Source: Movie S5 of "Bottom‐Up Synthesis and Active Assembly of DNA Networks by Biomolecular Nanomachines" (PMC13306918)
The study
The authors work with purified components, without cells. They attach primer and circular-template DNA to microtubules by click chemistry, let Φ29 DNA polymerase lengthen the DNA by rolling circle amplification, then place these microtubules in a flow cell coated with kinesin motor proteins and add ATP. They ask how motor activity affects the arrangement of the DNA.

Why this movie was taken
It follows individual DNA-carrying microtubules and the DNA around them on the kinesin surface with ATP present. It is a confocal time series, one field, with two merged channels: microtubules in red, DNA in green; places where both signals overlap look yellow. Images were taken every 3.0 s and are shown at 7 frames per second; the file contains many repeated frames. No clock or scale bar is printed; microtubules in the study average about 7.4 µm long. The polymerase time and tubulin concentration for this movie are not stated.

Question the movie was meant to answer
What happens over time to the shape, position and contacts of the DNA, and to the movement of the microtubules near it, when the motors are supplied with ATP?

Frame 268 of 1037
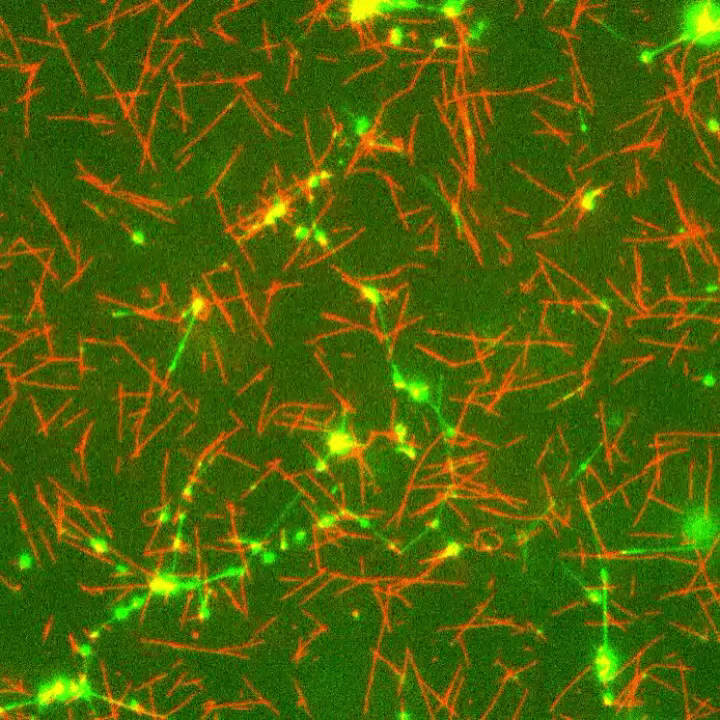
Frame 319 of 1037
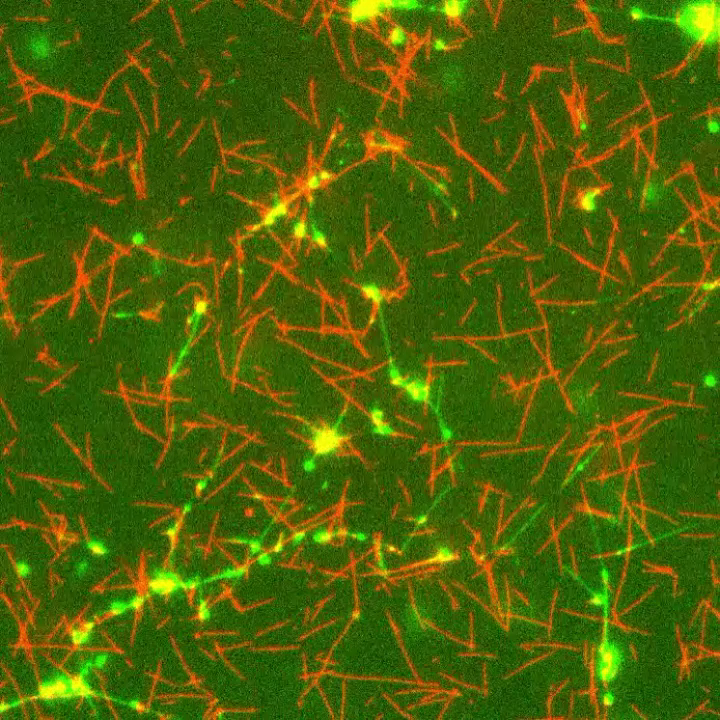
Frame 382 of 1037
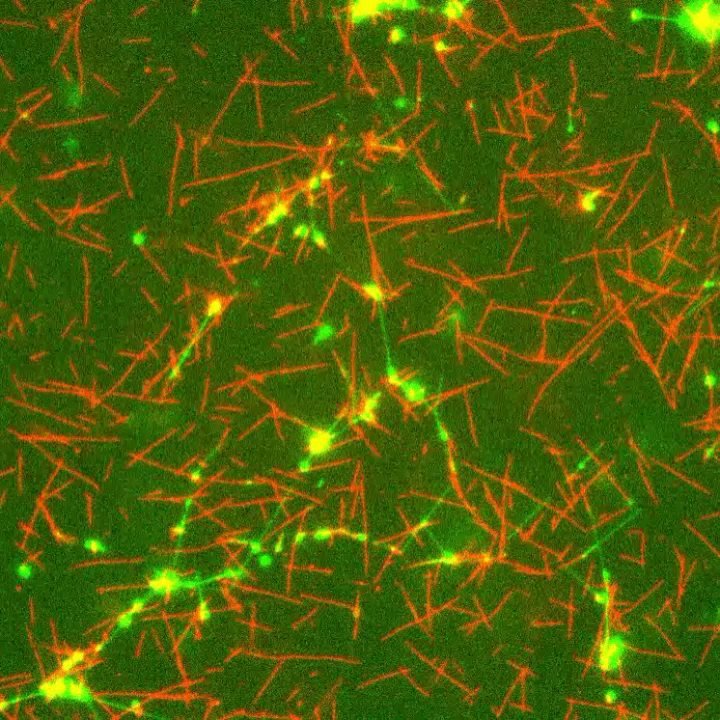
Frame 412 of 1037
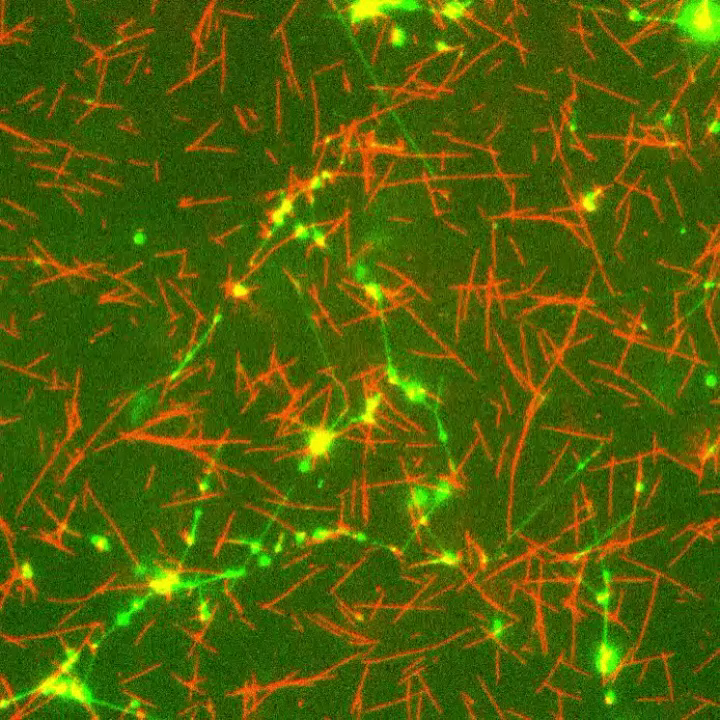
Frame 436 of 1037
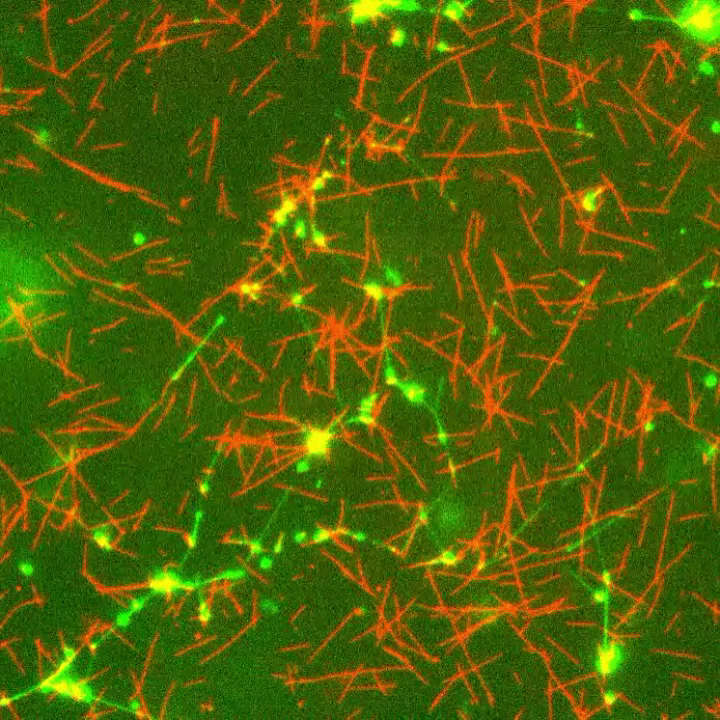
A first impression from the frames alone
Two converging DNA strands may zip together, turning a V into a Y with a shared stem. Early close-ups (259-319) show a near-vertical faint strand and an oblique strand from the neighbouring clump, meeting at or close to the small bead. By 575-599, and clearly at 720-1036, they meet at a vertex above the bead, with one shared stem of about 2-3 µm by eye below it. The Y then persists to the end despite heavy filament traffic. Known physics: a three-way junction under tension settles where the pulls balance, and two adhesive or entangled strands under tension can zip until adhesion balances tension. Inference: motor-loaded rolling-circle products may merge laterally into bundles, a coarsening route different from end contact or coil capture. The notes call this a junction of shared tethers but do not report the vertex moving.

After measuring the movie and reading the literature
Two crossed DNA strands close a side gap
In one fork, two stretched DNA strands that already touched at a crossing came together below that crossing within about one and a half minutes, as a DNA blob on the end of one swung onto the other; the upper fork, which was there from the start, did not shorten its shared section when its arms were pulled further apart.

The first reader saw two DNA strands meeting as a V at a bead and later as a Y with a shared stem, and proposed zipping. That conversion did not happen. The upper vertex is about 2.5 µm above the bead in the very first images, which is one of the reader's own refuting conditions.

Something related did happen, lower and earlier, in the one fork tracked. At first the strands form an X: they touch just below the upper vertex, then part again, one ending in the bead and one in a lower anchor. The bead sits 0.85 µm to the side for 45 s, then swings in and reaches the other strand by about 135 s. Two ridges become one, starting nearest the crossing, and the stem narrows.

Whether this is two strands lying side by side is likely but not settled. One brightness measure stays level at about twice a single strand; another falls by about a sixth or more. Later two-ridge fits flicker on and off, probably from bead halo. There is no z-stack, and display gamma is unknown.

The cause is untested. The gap closes because one arm rotates with its bead, and microtubules touch the bead as motion begins, but they cross everywhere. Adhesion balancing tension is only weakly supported. Later the upper arms open from about 50 to 90 degrees and the stem does not shorten in the 12 of 16 windows that could be fitted. A pinned or entangled crossing does this naturally; a freely sliding adhesive fork would need tension to fall about threefold, which nobody measured. The axon literature draws the same distinction between simple and entangled zippers (PMC5478281).

In Movie S8, one thick fibre splits from below up to near a bead between about 195 and 285 s, then looks single again from about 350 s. Brightness there is not conserved through the split, so the second step may be merging or loss of a strand. Of four other movies opened, only this one was measured; no control without motor activity is available as a movie.

The authors already name fibre-to-fibre attraction and thickening, caption S8 as merging, and assume adhesion on crossing in their model. Figure 5 was opened; Figures 1-4 and 6 were read only as captions.

Verdict: partly confirmed, and ordinary. Place, time and vertex creation were wrong; lateral pairing is probable in one fork and is a further example of a mechanism the paper reports.

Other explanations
1. Adhesive zipper with a freely moving vertex: about 0.15. For: downward closure. Against: closure follows the bead swing; upper stem did not unzip on widening.
2. Overlap in projection without adhesion: about 0.15. Single plane and about 0.5 µm blur. Against: the pair moves about 1 µm left together.
3. Loss or collapse of one strand: about 0.15. For: brightness decline in a check. Against: a check.
4. Pixel artefact (drift, repeated frames, microtubule bleed): below 0.05.
5. First reader's version, the V from the upper arms zipping up from the bead: below 0.03, since the vertex is there at the start.

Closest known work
PMC13306918 (source, opened): nearest. Same lateral merging of DNA fibres in the same system; no fork geometry or kinetics in the parts read.
PMC5478281 (opened, passages): axon zippers, vertex set by adhesion against tension, with entangled zippers that stay static. Same geometry and the same free/entangled distinction; living axons.
PMC8741771 (opened, passages): theory of keratin bundle networks with junctions that move along edges; different polymer.
PMC12326010 (listing only, not opened): DNA braids in optical traps.
Left as new: only the time course of one gap closing and one stem that kept its length. Eight searches returned no tracked zipping of rolling-circle DNA under gliding microtubules.

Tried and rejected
Vertex created between 259 and 599: rejected, present at the start. Stepwise stem growth: not seen, but 4 of 16 windows failed and position error is a few tenths of a µm. Tension ratios from angles: computed, not relied on (halo on left arm, unknown surface drag). Right-arm brightness of a check: not used, biased by halo. S8 brightness: roughly 300 before splitting, about 200 for the two split strands, about 160-240 after apparent re-merging, so conservation is not shown there and re-merging is not separated from strand loss; the upper bead also jumped about 20 px between 330 and 345 s. A memory failure was rerun. Not run: fork census in S5, microtubule-contact statistics, quantification of S2, S4 and S6.

